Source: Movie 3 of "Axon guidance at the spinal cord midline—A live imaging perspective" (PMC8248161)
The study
The authors culture chicken embryo spinal cords and film individual commissural axons at the floor plate, the ventral midline structure that serves as their intermediate target. They use two preparations: the intact cord, and the "open-book", in which the cord is opened along its dorsal midline and laid flat.

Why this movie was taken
It documents the open-book preparation, for comparison with the intact cord. The cord was electroporated on one side at stage HH17-18 and dissected at HH24; no gene was knocked down. Three panels show the same field, rostral up. Top, magenta: Math1::tdTomato-F, membrane-targeted, in dI1 commissural neurons and their axons. Middle, green: β-actin::EGFP-F, membrane-targeted, in cells and axons generally on the electroporated side. Bottom: brightfield. White dashed lines mark the floor plate boundaries and the magenta dashed line the midline. Images are maximum projections of z-stacks taken every 15 min with a 20x objective; the printed clock runs from 0.00 to 4.25 h. Scale bar 50 µm.

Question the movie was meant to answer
How do dI1 axons grow in and around the floor plate in a cultured open-book spinal cord, and which paths do they take over time?

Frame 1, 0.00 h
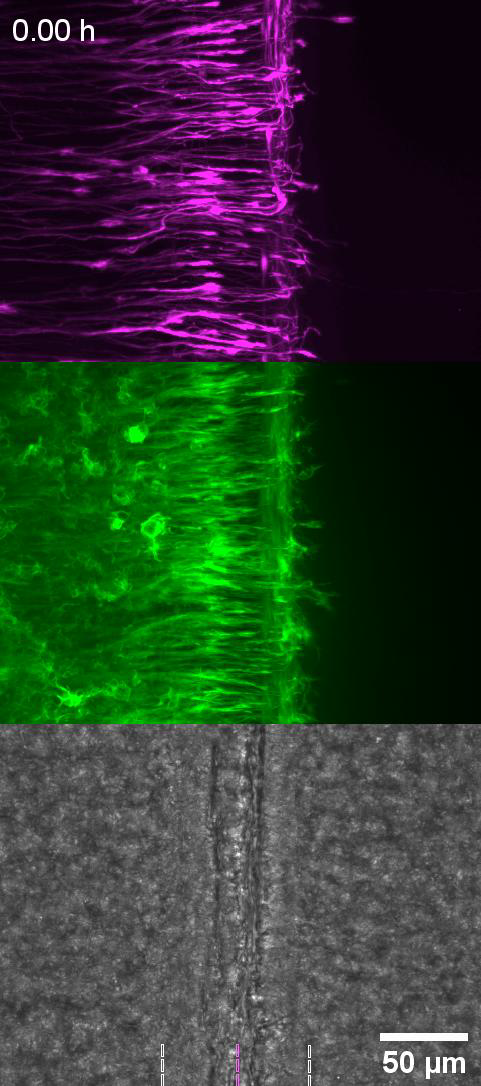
Commissural dI1 neurons of the dorsal spinal cord send axons ventrally to the floor plate, an intermediate target. From other work, floor-plate cues first draw these axons in. The axons then change their responsiveness and, guided by graded Shh and Wnt signals, normally turn rostrally only after leaving the floor plate on the far side (shown in rodents, PMC5779225). This movie asks whether and how dI1 axons follow that route in a cord opened dorsally and laid flat. Because only one side was electroporated, labelled processes on the opposite side are most likely axons that have crossed.

The pathway is already busy at the start. Math1-driven tdTomato-F shows many roughly parallel dI1 axons entering from the electroporated side, with thick swellings, probably growth cones or small fascicles, lying within the floor plate just before the midline. Others have crossed and join a longitudinal band about mid-way between the midline and the marked far boundary; one thick process bends rostrally there, so some axons seem to turn before the exit site. One thick growth cone lies about 24 µm past that boundary and a few fine tips wander beyond it, so a second, straight route is already in use. β-actin-driven EGFP-F also marks the electroporated tissue and many crossing fibres, while the opposite side beyond the exit zone is nearly unlabelled. A single frame cannot show which tips are advancing.

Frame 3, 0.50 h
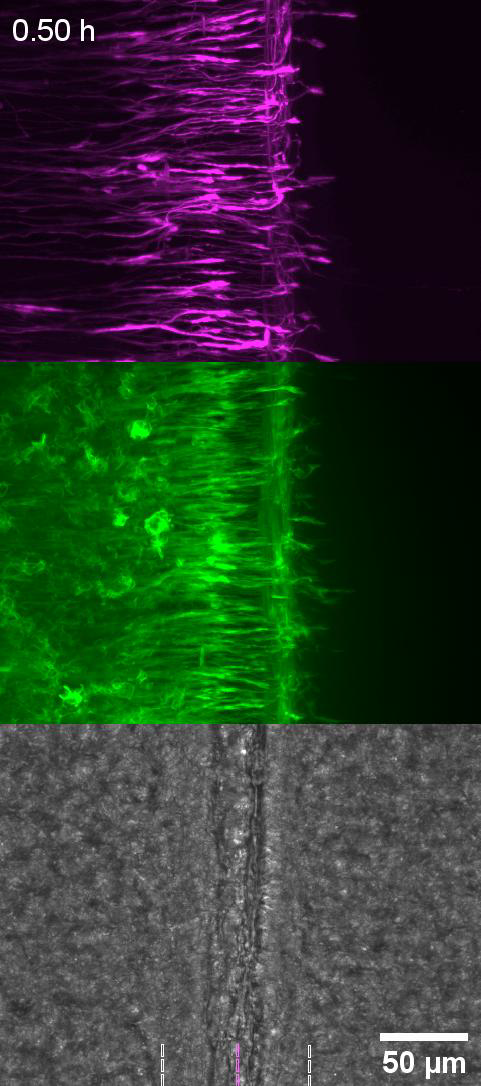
The dI1 axons are growing actively, at speeds that seem to depend on where they are along the route. On the electroporated side, Math1-driven tdTomato-F shows two thick growth cones approaching the floor plate at roughly 50-60 µm/h, if each is the same one between 15-min samples; one reaches the near boundary. Several swellings just before the midline creep forward at only about 10 µm/h relative to nearby EGFP-F-labelled cells. They are therefore probably slow growth cones rather than fixed thickenings of shafts, perhaps held back by contact with floor-plate cells.

At the far side, several growth cones move outward past the boundary at about 20-25 µm/h, slowed perhaps by sampling exit cues, while the most rostral tip nearly stalls. They have not yet turned, so these axons overshoot into contralateral tissue. Others probably turn earlier: elongated swellings in the longitudinal band, inside the floor plate, shift rostrally. This suggests two post-crossing paths.

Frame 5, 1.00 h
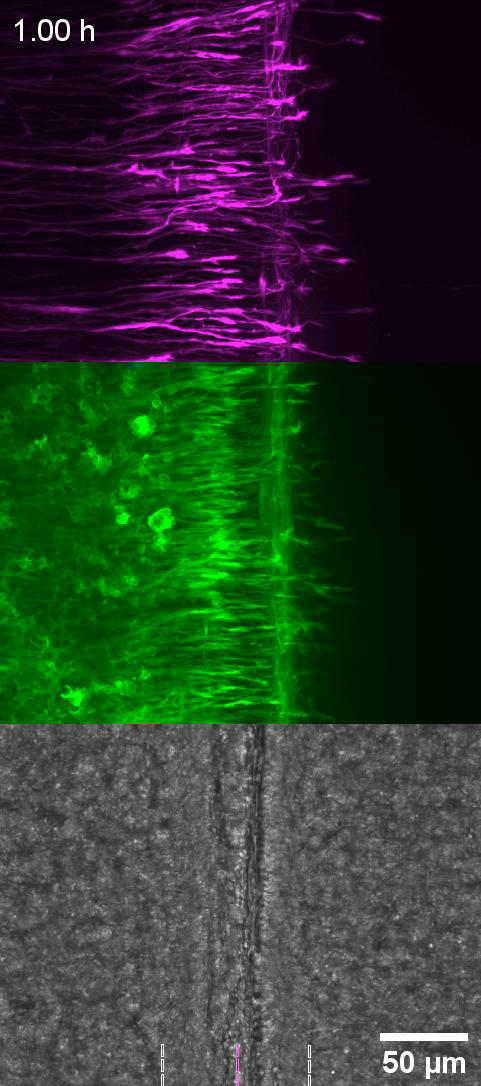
The dI1 axons keep spreading along two post-crossing routes. Within the floor plate, an elongated tdTomato-F-positive swelling, probably a growth cone, travels rostrally about 14 µm past the midline, beside the longitudinal band, at roughly 60 µm/h if it is the same one throughout. It leaves the corner where a thick caudal process seemed to bend; the horizontal part now extends outward, so that bend may have been two overlapping axons. The more rostral bend persists, as expected of a shaft whose tip has already turned.

Beyond the far boundary, several growth cones advance outward at about 25-30 µm/h without turning, and one near the rostral end of the field runs at nearly 50 µm/h. The most rostral tip pauses and then gains about 13 µm in one 15-min interval, so its earlier stall was temporary. Such stop-and-go growth probably reflects intermittent adhesion and cytoskeletal engagement.

On the electroporated side, one growth cone slows and broadens just after entering the floor plate, consistent with, though not proving, local sampling of cues.

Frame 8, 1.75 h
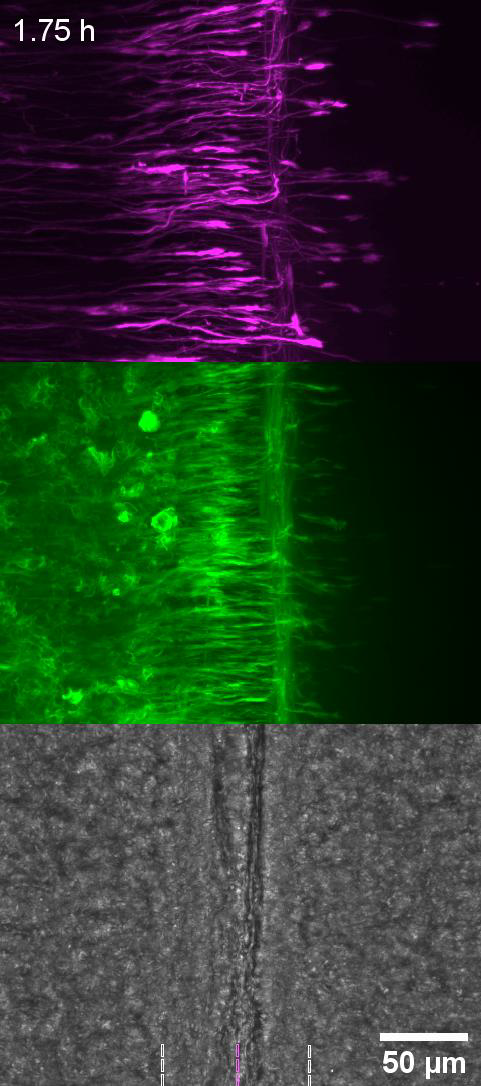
The dI1 axons now show their route choice in neighbouring growth cones. Near the caudal end of the field, one tdTomato-F-positive tip stops outward growth about 9 µm inside the far boundary and spreads into a branched shape with a bright rostral arm and a shorter caudal prong. Its neighbour grows straight across the boundary at about 18 µm/h over the last half hour, ending about 7 µm beyond it. The first tip is probably testing directions with filopodia; graded Shh or Wnt could favour its rostral arm at this moment, but neither is measured here.

Axons that have already turned keep growing: the elongated growth cone near the midline advances rostrally in uneven steps, averaging about 35 µm/h. Outside the floor plate, tips continue outward unturned, and the most rostral surges after another pause, averaging about 44 µm/h.

On the electroporated side, several floor-plate growth cones move midlineward, from under 10 to over 30 µm/h, so axons at the same position on the route do not share one speed.

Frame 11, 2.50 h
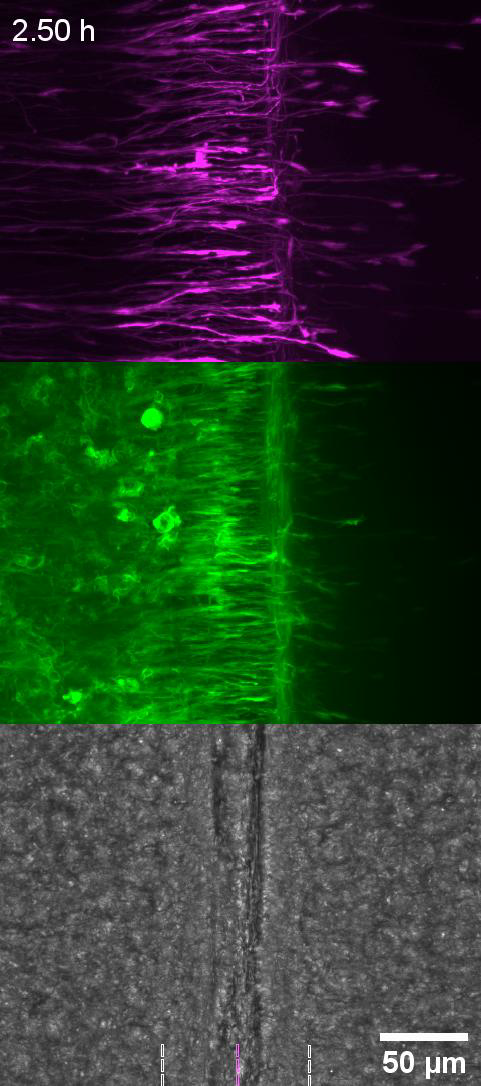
The dI1 axons mostly keep overshooting the floor plate, and the branched growth cone has not consolidated a rostral turn. Its bright rostral arm thins to a fine process while the bulk shifts caudally and outward, and by 2.50 h a fainter process extends straight outward past the boundary from the same place. That process could be another branch of the same growth cone or an overlapping axon. Its neighbour exits diagonally, outward and slightly caudally, slowing from about 40 to 20 µm/h.

Beyond the boundary, several tips average 35-45 µm/h and remain unturned. The most rostral is already about 95 µm out at 2.25 h and reaches the edge of the field, while the one beside it stalls about 85 µm out. Two tips that run side by side briefly look like a fork at 2.50 h, when one pulls ahead by about 14 µm. In the longitudinal band, an elongated growth cone still moves rostrally, at about 20 µm/h.

In the floor plate, several swellings advance only about 10-12 µm/h, some nearing the band. Before the midline, a broadened growth cone carries a crosswise arm that shifts from caudal to rostral, perhaps exploration. A thin crosswise process already lay ahead of this growth cone earlier, so part of the arm may belong to another axon.

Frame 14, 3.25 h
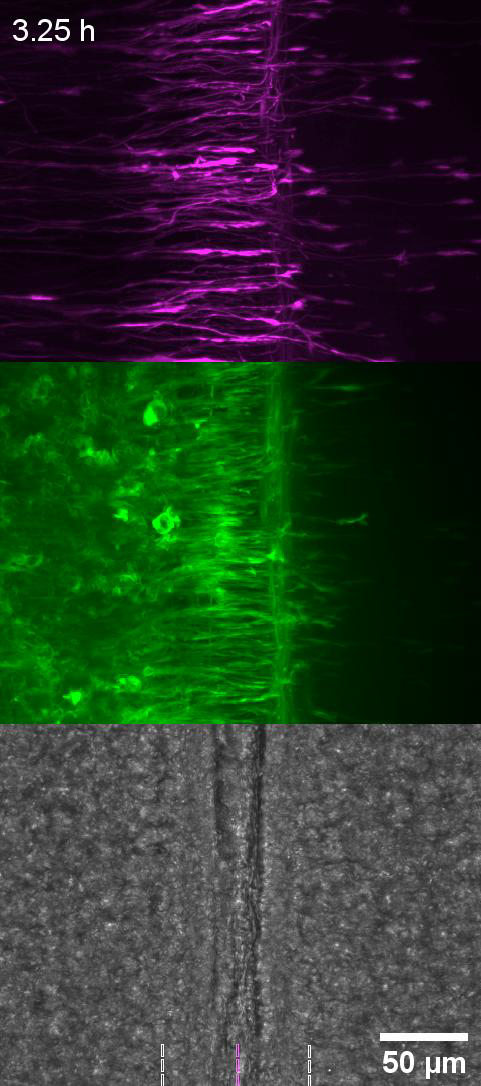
The dI1 axons are still crossing the floor plate, and most of those past its far boundary remain unturned. The broadened growth cone before the midline draws in its thick rostral arm, becomes streamlined and extends about 15 µm toward the midline. Probably, actin-driven side protrusions collapsed as growth consolidated along one axis.

At the longitudinal band, several growth cones cross outward at about 20-45 µm/h without turning, while one elongated tip nearer the midline moves rostrally at about 50 µm/h. The two routes therefore coexist at the same stage. The branched growth cone at the boundary loses its rostral arm; a caudal arm lengthens along the boundary until 3.00 h and then thins. The process leaving outward from the same place advances at about 40 µm/h between 2.50 and 3.00 h. If that process is its branch, the growth cone has split, sampled both directions and gone straight on; an overlapping axon is the alternative. Its diagonal neighbour leaves the field caudally.

Outside the floor plate, the leading dI1 tips average roughly 40-45 µm/h, some lying over 90 µm past the boundary. One spiky growth cone stalls while its neighbour advances, suggesting local, cell-specific differences in adhesion or signalling. An EGFP-F-positive tip forks after slowing, probably sampling two directions.

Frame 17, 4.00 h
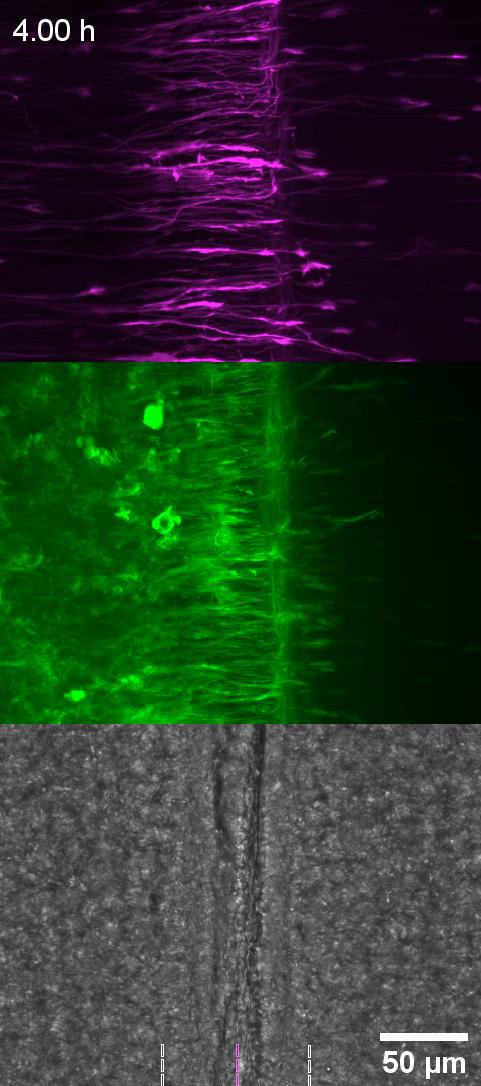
The dI1 axons now show different behaviours at the far floor-plate boundary. One Math1-driven tdTomato-F growth cone moves about 17 µm, from just inside this boundary to just beyond it. It spreads into several arms midway, at 3.50-3.75 h, and by 4.00 h it has slowed and kept a blunt leading tip with a trailing caudal arm. This probably reflects filopodia and lamellipodia testing exit cues. A second growth cone, curved at 4.00 h, crosses just caudal to it. A more caudal neighbour instead jumps about 13 µm across the boundary in 15 min, then slows to roughly 10 µm/h while staying compact. Exit can therefore occur without a visibly branched stage.

Beyond the boundary, several unturned tips still average 35-45 µm/h outward. The rostrally bent shaft past the midline persists, so both post-crossing arrangements coexist. The forked EGFP-F-positive tip advances slowly and now looks like a single, slightly rostrally curved process, probably having lost one branch.

Before the midline, a thick growth cone advances steadily at nearly 30 µm/h, suggesting that the floor plate does not force every axon to pause there.

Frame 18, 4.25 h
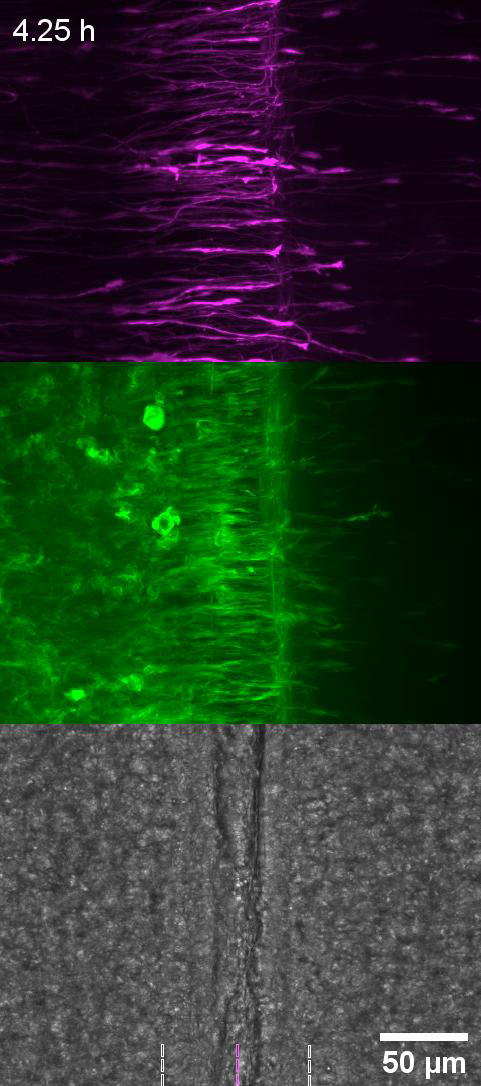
The dI1 axons end the movie still advancing at every stage of the route, and their growth cones change shape as they go. Just beyond the far boundary, the branched growth cone streamlines into a compact tip on a straight shaft and gains about 7 µm, as if exploration gave way to directed extension. The second growth cone beside it moves outward by about 14 µm and passes it without turning.

At the longitudinal band, a tdTomato-F-positive growth cone slows and splays with a rostral arm, possibly testing a turn. A more caudal one extends about 9 µm outward and fans out at the boundary. The thick pre-midline cone reaches the midline at nearly 40 µm/h without pausing.

Farther out, the EGFP-F-positive tip branches again while barely advancing, so its earlier simplification was temporary. Most exited tips remain unturned, whereas the rostrally bent shaft persists. Overshoot is therefore common here, but its cause, including any effect of culture, is untested.

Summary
Commissural dI1 axons grow to the floor plate, cross it and, from other work, normally turn rostrally on its far side, guided by changing responses to cues including Shh and Wnts. At 0.00 h, Math1-driven tdTomato-F already shows axons throughout the floor plate, a longitudinal band between midline and far boundary, and a few tips beyond. By 1.00 h, the axons occupy two routes: some tips move rostrally near the band, at about 20-60 µm/h, while others grow straight outward. At 1.75-3.25 h, a branched growth cone at the boundary extends rostral and caudal arms but completes no rostral turn, while its neighbour exits. Many tips creep through the floor plate at about 10-15 µm/h, whereas leading tips outside it average about 35-45 µm/h and one is about 95 µm past the boundary by 2.25 h. Other axons keep crossing; at 4.00-4.25 h one thick growth cone reaches the midline without pausing. Growth cones repeatedly slow, spread and streamline, probably alternating cue sampling with extension.

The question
The movie answers this partly. The dI1 axons enter as roughly parallel fibres and cross the floor plate at uneven speeds. After crossing, a minority run rostrally inside the floor plate: such growth cones move at 0.50-2.50 h and again at 2.75-3.25 h, and a bent shaft persists. Most tips followed beyond the boundary overshoot unturned, clearest at 2.50, 3.25 and 4.25 h. I saw no tracked tip complete a stable rostral turn at the exit boundary, and none clearly recross. In the study's intact-cord recording (Movie 1), dI1 axons instead turn rostrally within roughly 10-35 µm of that boundary. The contrast fits an effect of the preparation, but these are two recordings of differently prepared cords. Opening need not abolish turning: rodent open-books cultured in collagen turn mostly normally (PMC5779225). Crowding, overlap in projections, 15-min sampling and tips leaving the field prevent complete path counts.

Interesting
1. Some rostrally moving dI1 growth cones run within about 4 µm of a dark edge in brightfield, inside the floor plate, though the band's brightest part lies about 12 µm farther out. A crease might steer axons into an early turn, or both could reflect normal anatomy. A matching edge on the near side of the midline carries no such band, so an edge alone is not enough; pre-crossing axons may simply not respond. Causation is speculative. Compare z-sections with intact cords, or vary the flattening.

2. The tdTomato-F signal in this band falls by about half between 0.00 and 4.25 h, but it falls by the same proportion in the floor plate before the midline, so the dimming does not show that the band empties. The band may largely hold axons that turned before filming, while those exiting in culture overshoot. Confidence is low, because a few tips still run rostrally. Track sparsely labelled axons and start imaging at different culture ages.

3. An EGFP-F-positive tip without obvious tdTomato-F grows at about 23 µm/h from 1.50 to 2.25 h, then gains only about 15 µm by 4.25 h and forks repeatedly, while many dI1 tips advance faster. It may belong to another neuron class, or be a stalled or weakly labelled dI1 axon. The slowing is clear, its identity is not. Use additional subtype reporters and compare many axons.

